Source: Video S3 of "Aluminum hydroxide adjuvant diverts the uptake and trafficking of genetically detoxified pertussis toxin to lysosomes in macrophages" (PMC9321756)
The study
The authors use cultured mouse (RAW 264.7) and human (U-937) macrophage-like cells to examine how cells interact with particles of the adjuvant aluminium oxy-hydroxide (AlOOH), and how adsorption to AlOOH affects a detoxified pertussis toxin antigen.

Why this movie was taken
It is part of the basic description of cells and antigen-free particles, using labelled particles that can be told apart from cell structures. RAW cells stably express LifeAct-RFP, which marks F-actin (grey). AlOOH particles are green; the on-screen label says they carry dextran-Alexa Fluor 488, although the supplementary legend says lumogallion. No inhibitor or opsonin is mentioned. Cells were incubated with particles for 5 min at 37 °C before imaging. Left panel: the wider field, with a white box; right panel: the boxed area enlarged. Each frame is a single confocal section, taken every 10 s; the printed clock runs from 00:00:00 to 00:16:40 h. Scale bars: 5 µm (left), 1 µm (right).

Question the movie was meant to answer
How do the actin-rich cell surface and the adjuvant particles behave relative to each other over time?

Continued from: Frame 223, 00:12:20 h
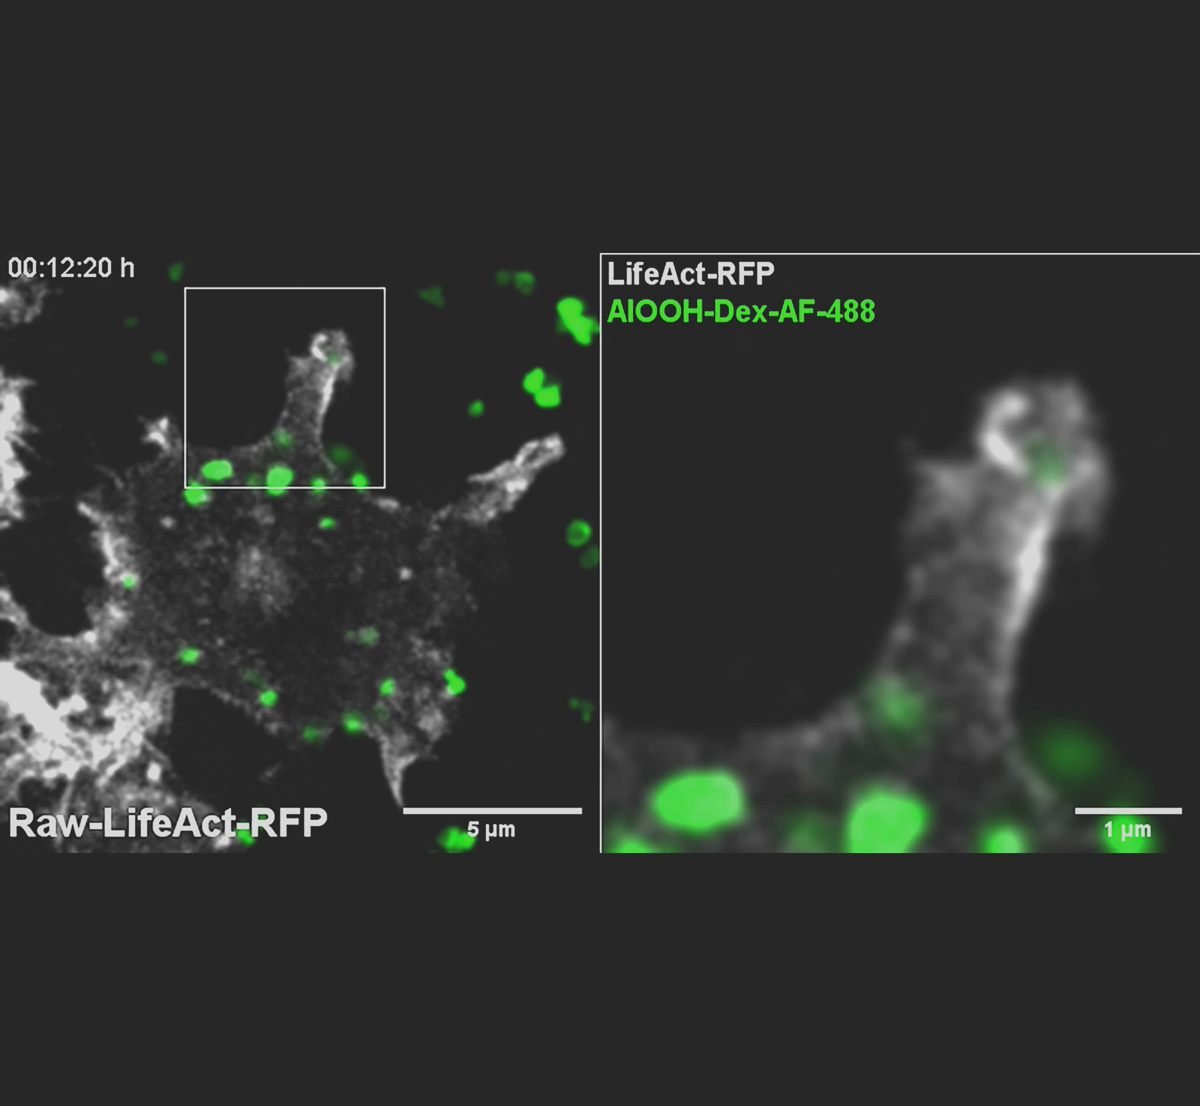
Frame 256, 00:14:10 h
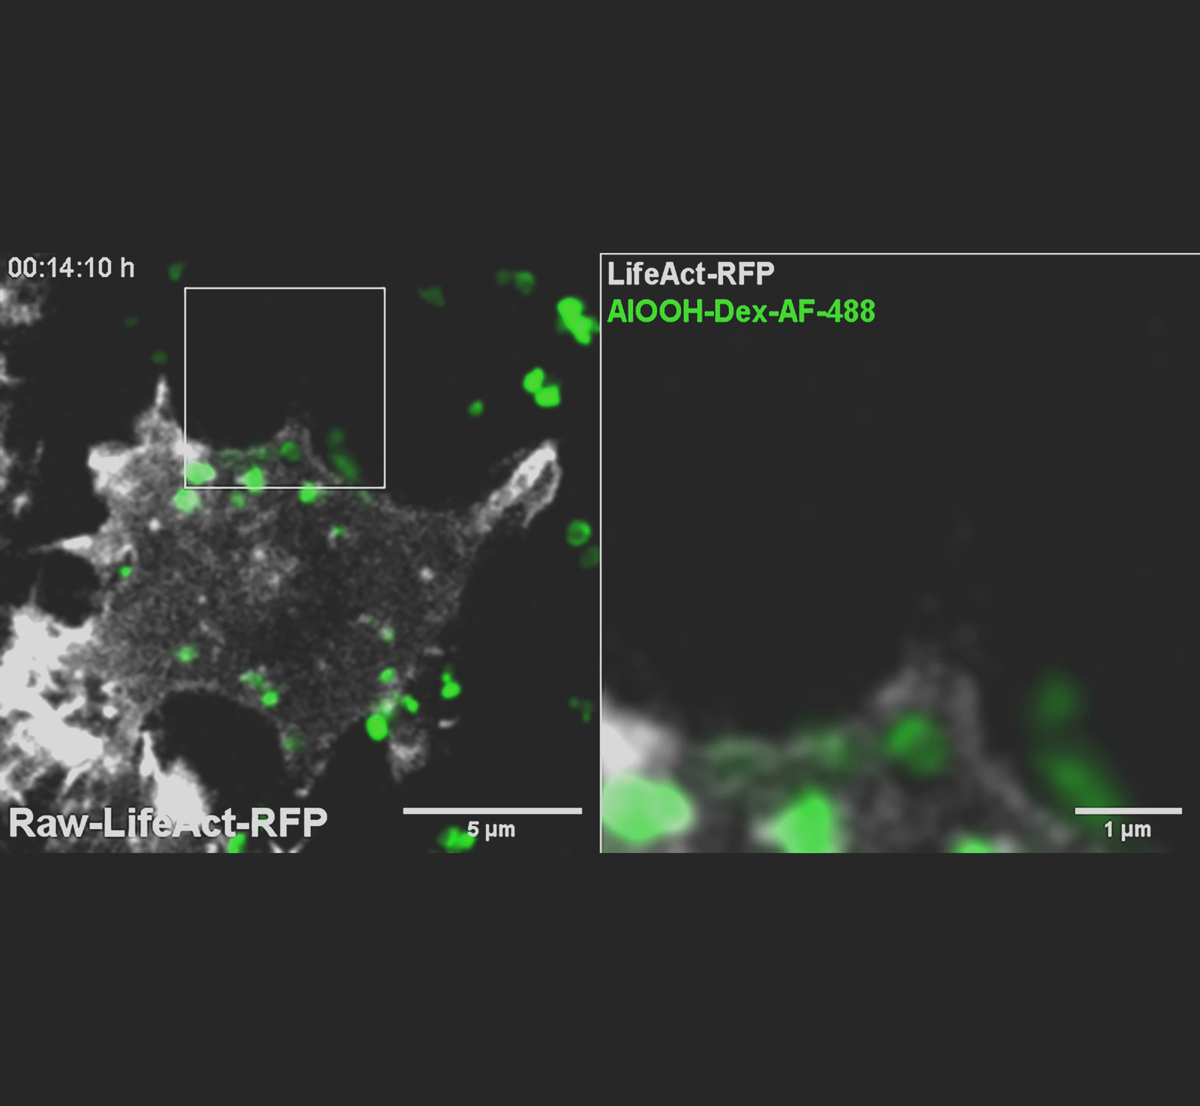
The macrophage now carries the smaller particle from the protrusion tip to its body inside an actin-rimmed compartment, the strongest evidence yet for engulfment at this site. From 760 to 790 s a bright F-actin ring surrounds the particle and a dark space beside it, so the structure resembles a loose phagocytic cup with a macropinocytic character. Most of that actin is gone by 810 s. The protrusion then shortens rapidly, and the particle's cellward speed rises from about 1 to 2 µm/min, covering nearly 3 µm in all. Actomyosin contraction and retrograde flow probably drive this.

At 830 s a tight ring about 1 µm across encloses the particle; by 850 s it has faded, leaving the particle just inside the margin. Transient actin around a newly sealed phagosome would fit, but so would the cortex of the shrinking stump, and sealing above and below is unseen.

The larger particle lingers at the margin, dimming as it leaves the section, while a neighbouring aggregate stays outside. F-actin meanwhile builds on another flank, so ruffling continues.

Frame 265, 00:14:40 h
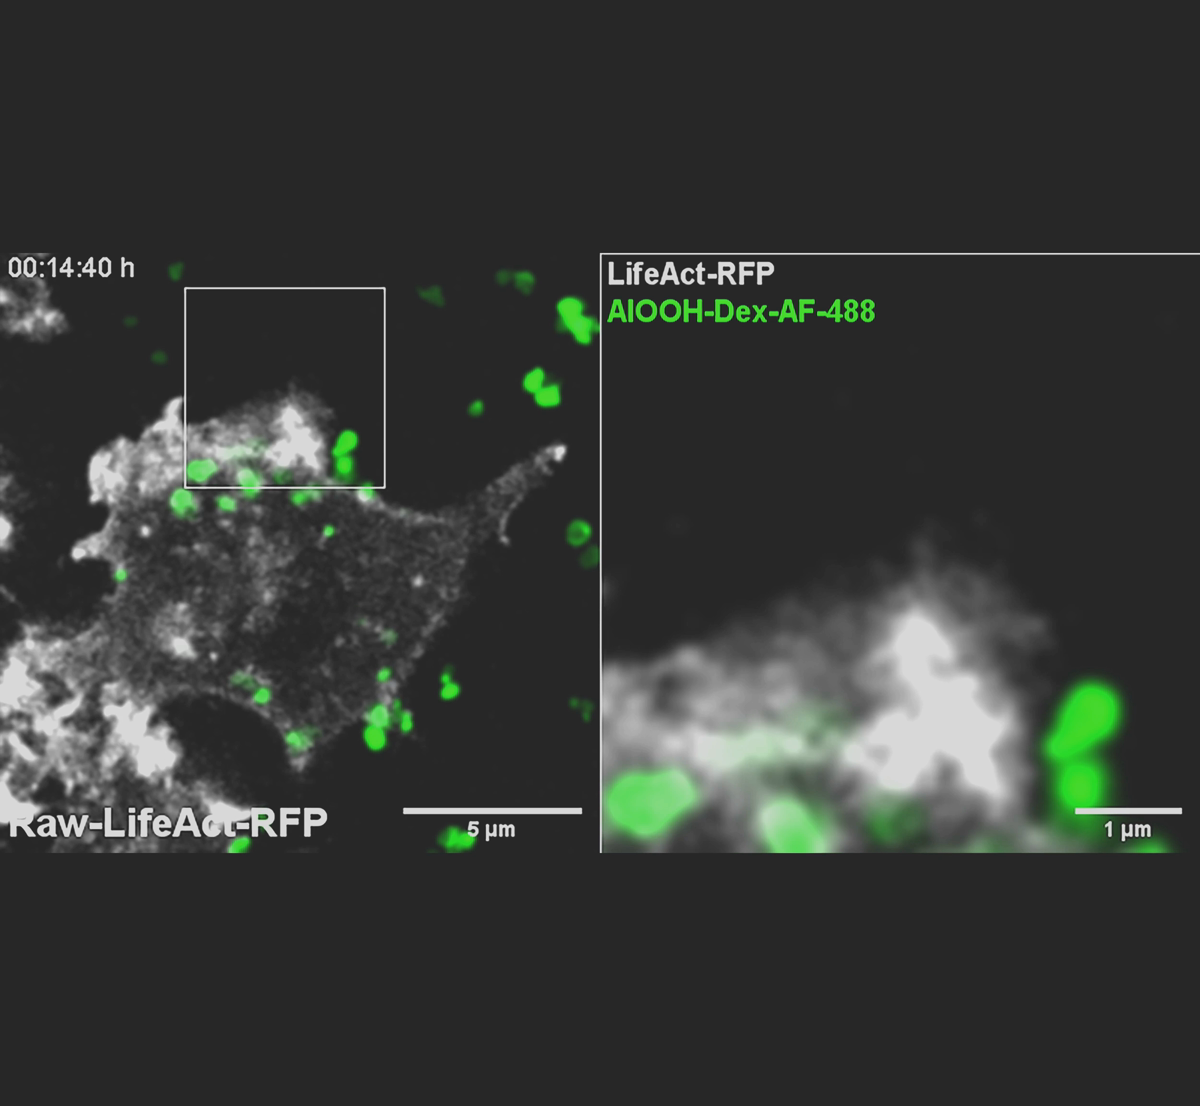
The macrophage sends out a new ruffle at the site of its last capture while the smaller particle keeps moving inward, so the particle's path is now uncoupled from the advancing edge. A faint protrusion regrows past the particle by 860 s, F-actin brightens in it by 870 s, and by 880 s a sheet over 4 µm wide has spread along the margin, probably by branched assembly. The particle travels about 0.7 µm cellward, near its earlier speed, and dims. The dense actin forms outward of it, without a persistent ring around it. That fits a phagosome being moved inward, though rearward cortical flow could still carry a surface-bound particle.

The aggregate just outside brightens sharply and shifts slightly by 870 s, while distant particles keep their brightness, so it moved locally into the section. The ruffle may be lifting or tilting it, which would imply contact out of plane; none is visible here.

On the other flank, the looped ruffle collapses into a thin process, consistent with independent actin cycles.

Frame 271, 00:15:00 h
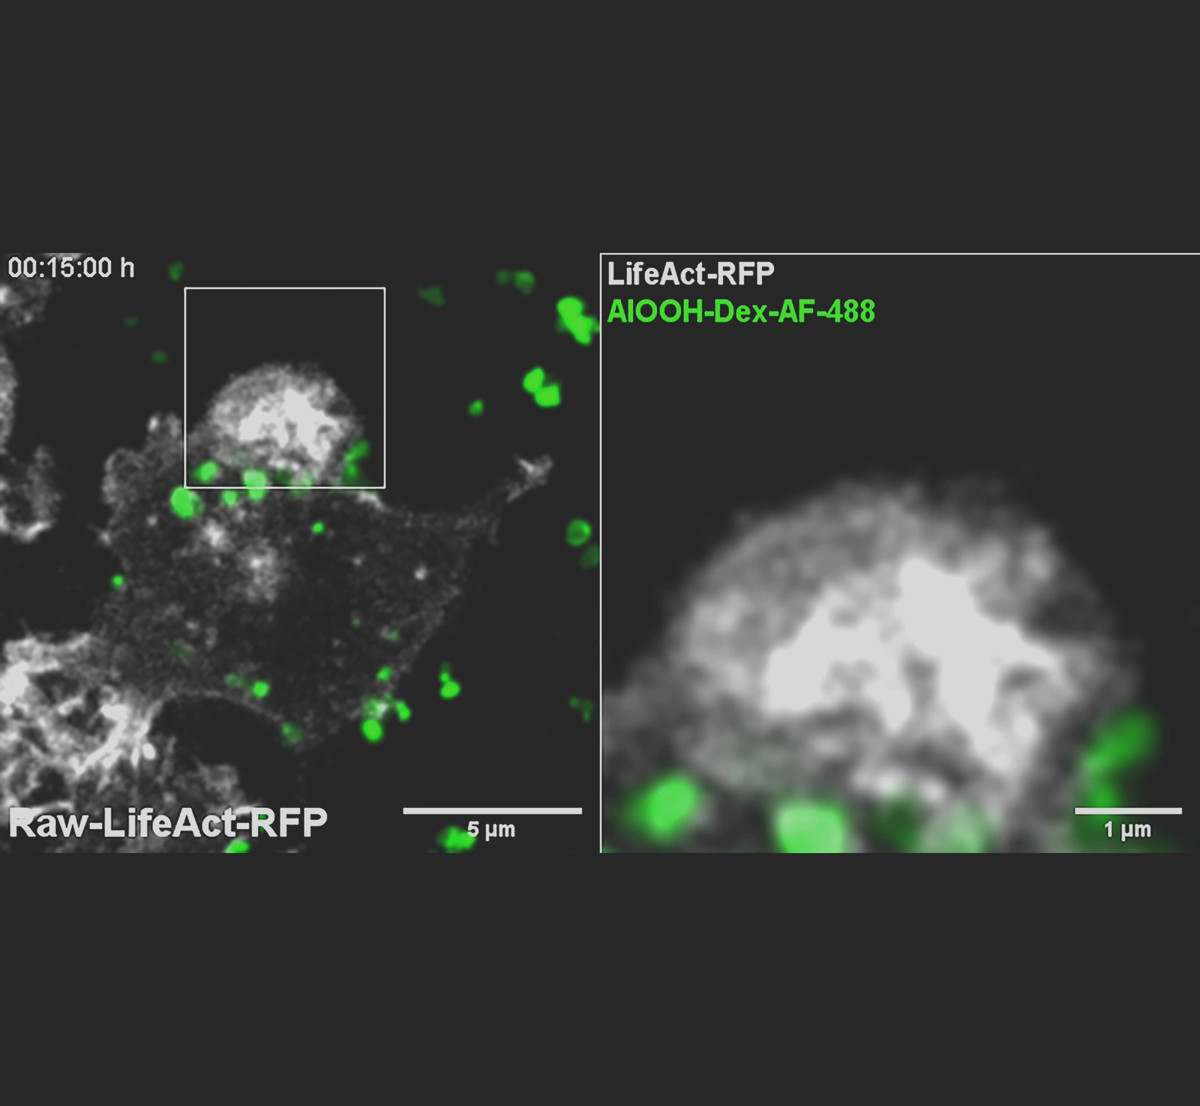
The macrophage inflates its new ruffle into a broad dome, pushing past the captured particle instead of pulling it in. Most of the advance, up to about 1 µm, comes by 890 s and then slows, while dense F-actin fills a core behind a dimmer front. By 900 s the core has opened into branching ridges around small dark pockets. Arp2/3 assembly at the front, with the sheet folding behind it, would explain this; the pockets could be macropinocytic, but no closed cup is seen.

The smaller particle's faint signal fades further with little travel, so its inward transport has slowed or left the section.

The dome's flank now meets the neighbouring aggregate, which shifts about 0.4 µm sideways and dims. That fits pushing and tilting out of focus, and supports my suggested ruffle contact, but not capture.

The adjacent ruffle loses F-actin as the dome grows. Competition for actin or Rac signalling is possible, but independent cycles remain sufficient.

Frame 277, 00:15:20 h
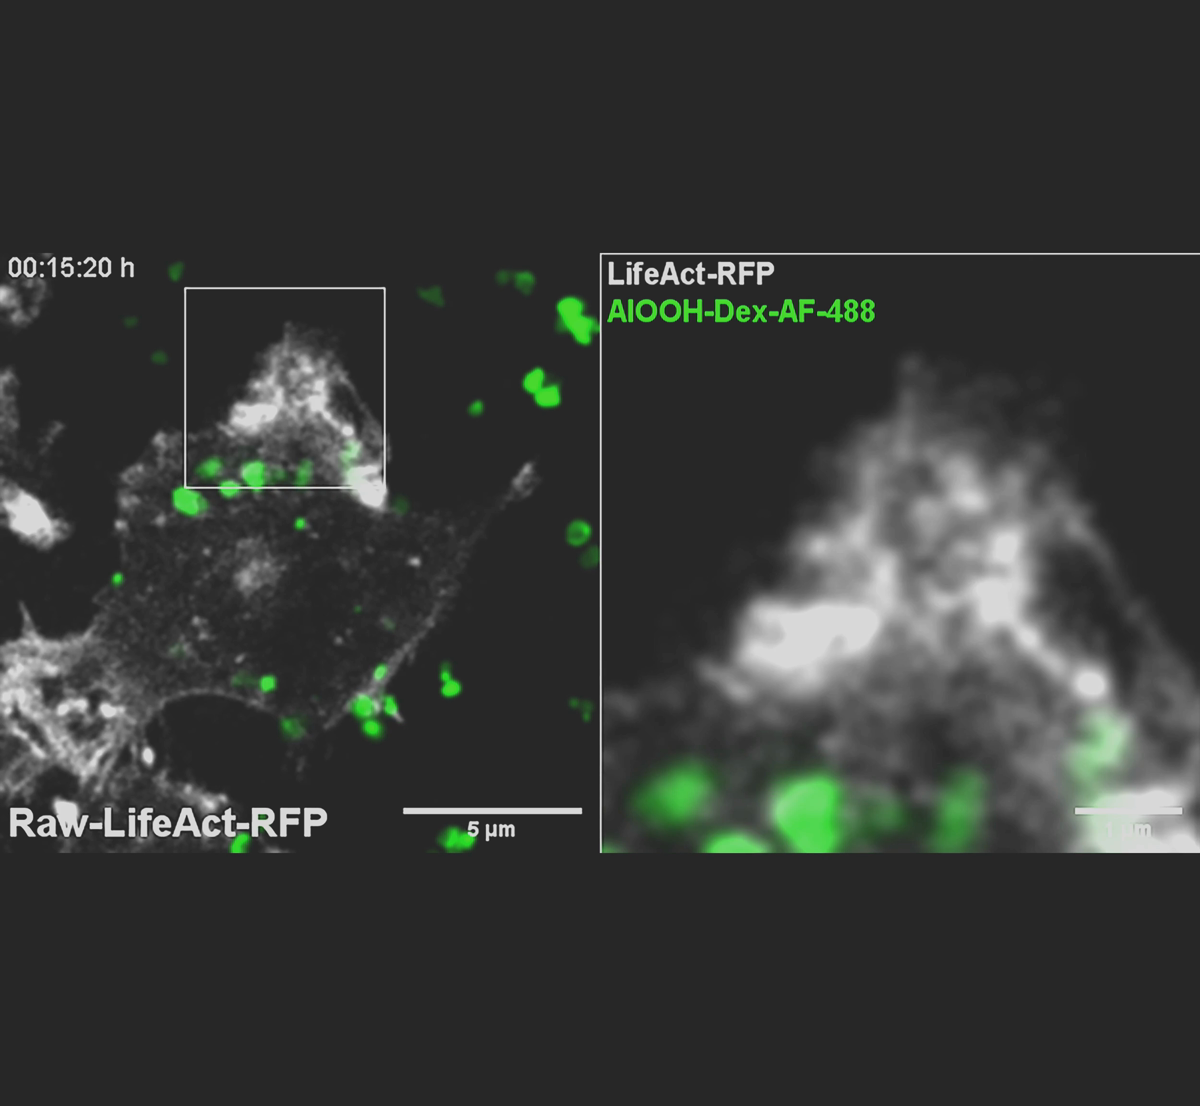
The macrophage turns from pushing the neighbouring aggregate to surrounding it with actin-rich membrane, while its dome collapses into a narrower peak. By 910 s the dense core breaks up, leaving a band on the far shoulder and a dense mass over the aggregate. By 920 s a beaded strand runs to the aggregate, dense actin lies at its cellward side, and a thin arm arches past it, bounding a dark gap. The aggregate moves only about 0.2 µm, so the cell came around it. This updates my earlier note of pushing without capture: it is now a cup candidate, probably loose and partly macropinocytic, though a folding ruffle fits and closure is unseen.

The peak meanwhile advances about 1 µm as the far flank retracts. Branched assembly at the front with disassembly and contraction behind would explain this.

The smaller captured particle's faint signal is no longer distinguishable, and other particles inside the margin barely move, so the outward surge does not carry them with it.

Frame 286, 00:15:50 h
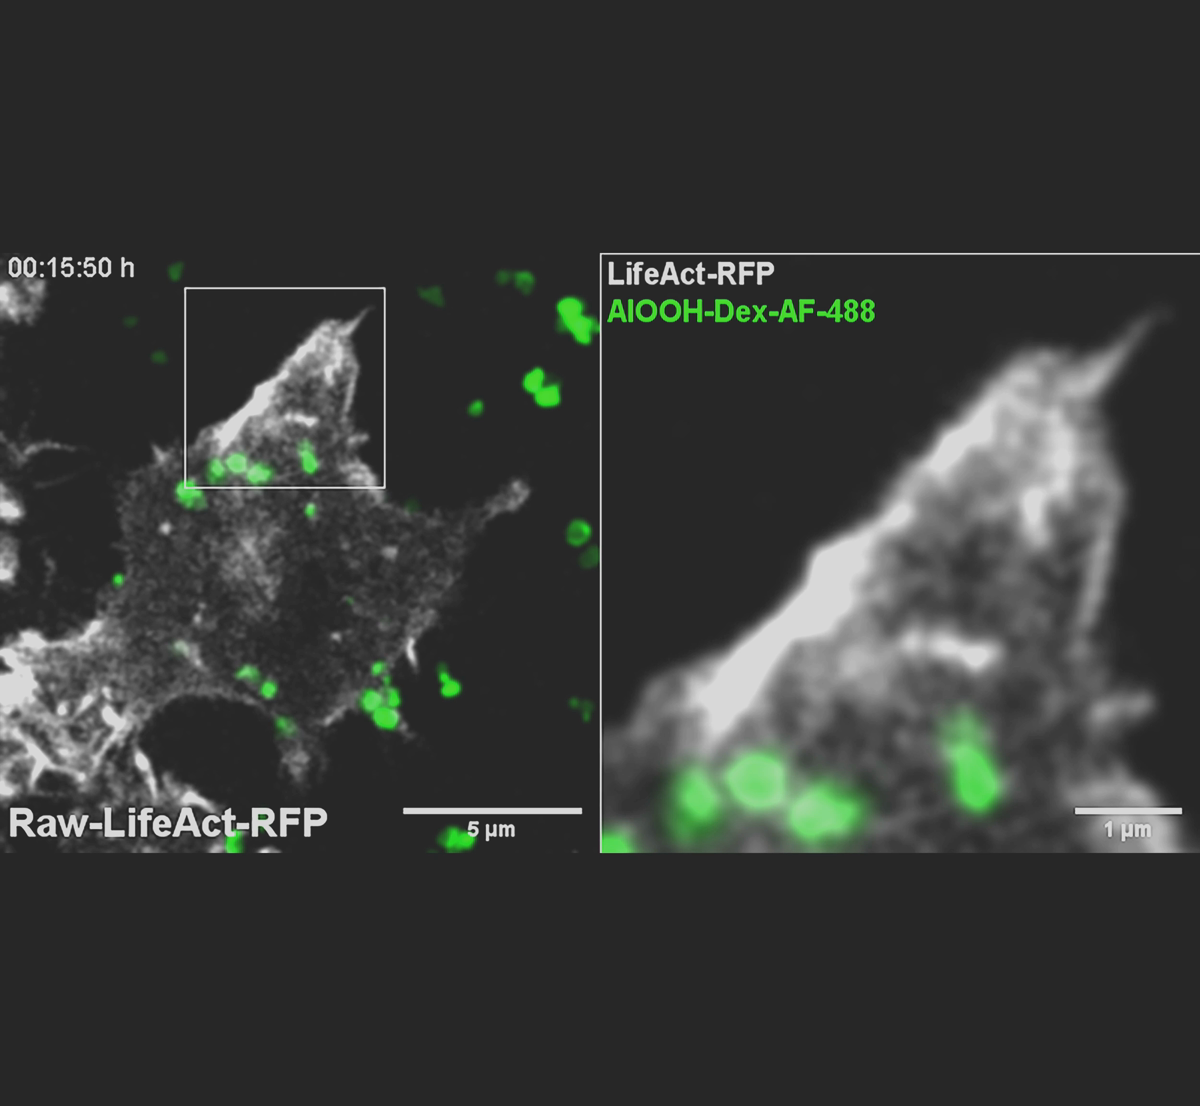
The macrophage consolidates its peak into a leaning, sharp-edged protrusion and closes the gap beside the aggregate, but this does not demonstrate capture. The aggregate's signal largely disappears by 930 s, while the arm still bounds an open slot; the slot is gone only at 950 s, when the arm has joined the flank. The dense F-actin over the site shrinks and dims without revealing the aggregate, so it was not simply hidden by bright LifeAct. It probably left the section, carried by membrane or tilted away; engulfment out of plane remains possible. The slot may have sealed as a macropinosome, or the arm may simply have folded flat.

On the opposite flank, separate actin patches merge into a dense, nearly straight band several micrometres long, consistent with cortical tension or a ruffle folding back. A filopodium grows from the tip, probably by bundled elongation.

One particle within the cell outline moves about 0.5 µm outward while its neighbours barely shift. I had said these particles were not carried along; at least one now moves independently.

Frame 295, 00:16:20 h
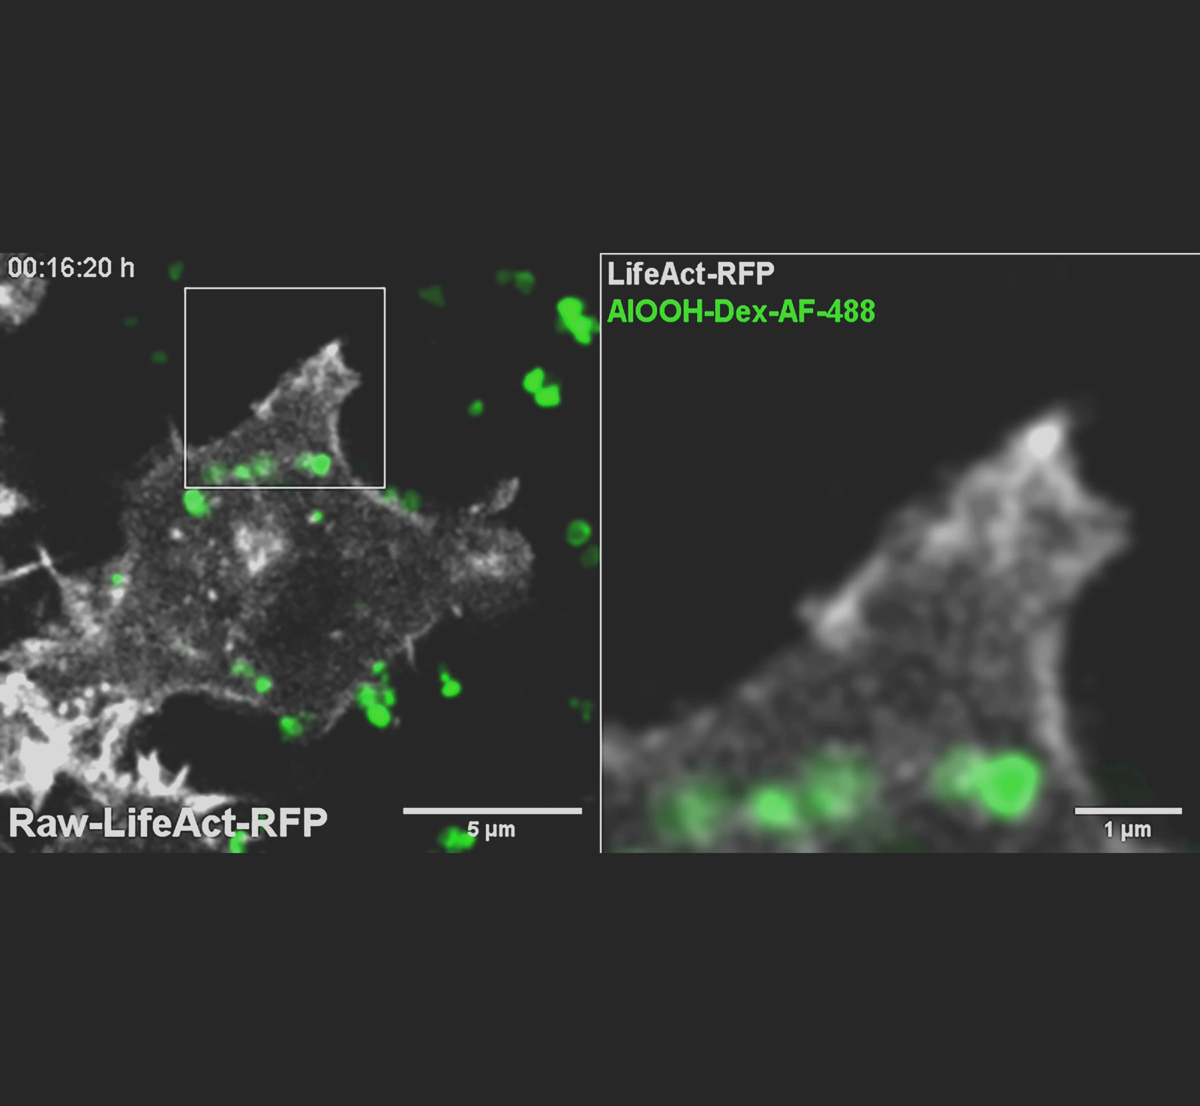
The macrophage now dismantles the actin that shaped its peak and begins to withdraw it, while another flank spreads. The straight band breaks into patches by 960 s and is reduced to small foci by 970 s, with dense F-actin persisting at the tip. The flanks pull in concavely, consistent with cortical tension between anchored points, and the tip has retreated by nearly 1 µm by 980 s. Its filopodium lengthens to about 1.5 µm by 970 s, partly as its base retreats, then is lost within 10 s through retraction or leaving the section.

The particles at the protrusion's base are not drawn inward with it. One elongated aggregate rotates by 960 s and shifts a few tenths of a micrometre sideways, then barely moves. It is probably loosely held in a compartment or on the surface; reorientation alone cannot distinguish these.

No bright aggregate reappears at the last contact site, but faint signals beside the flank leave its fate open. A rounded lobe about 2 µm across meanwhile spreads on the other flank, further supporting independent ruffling cycles.

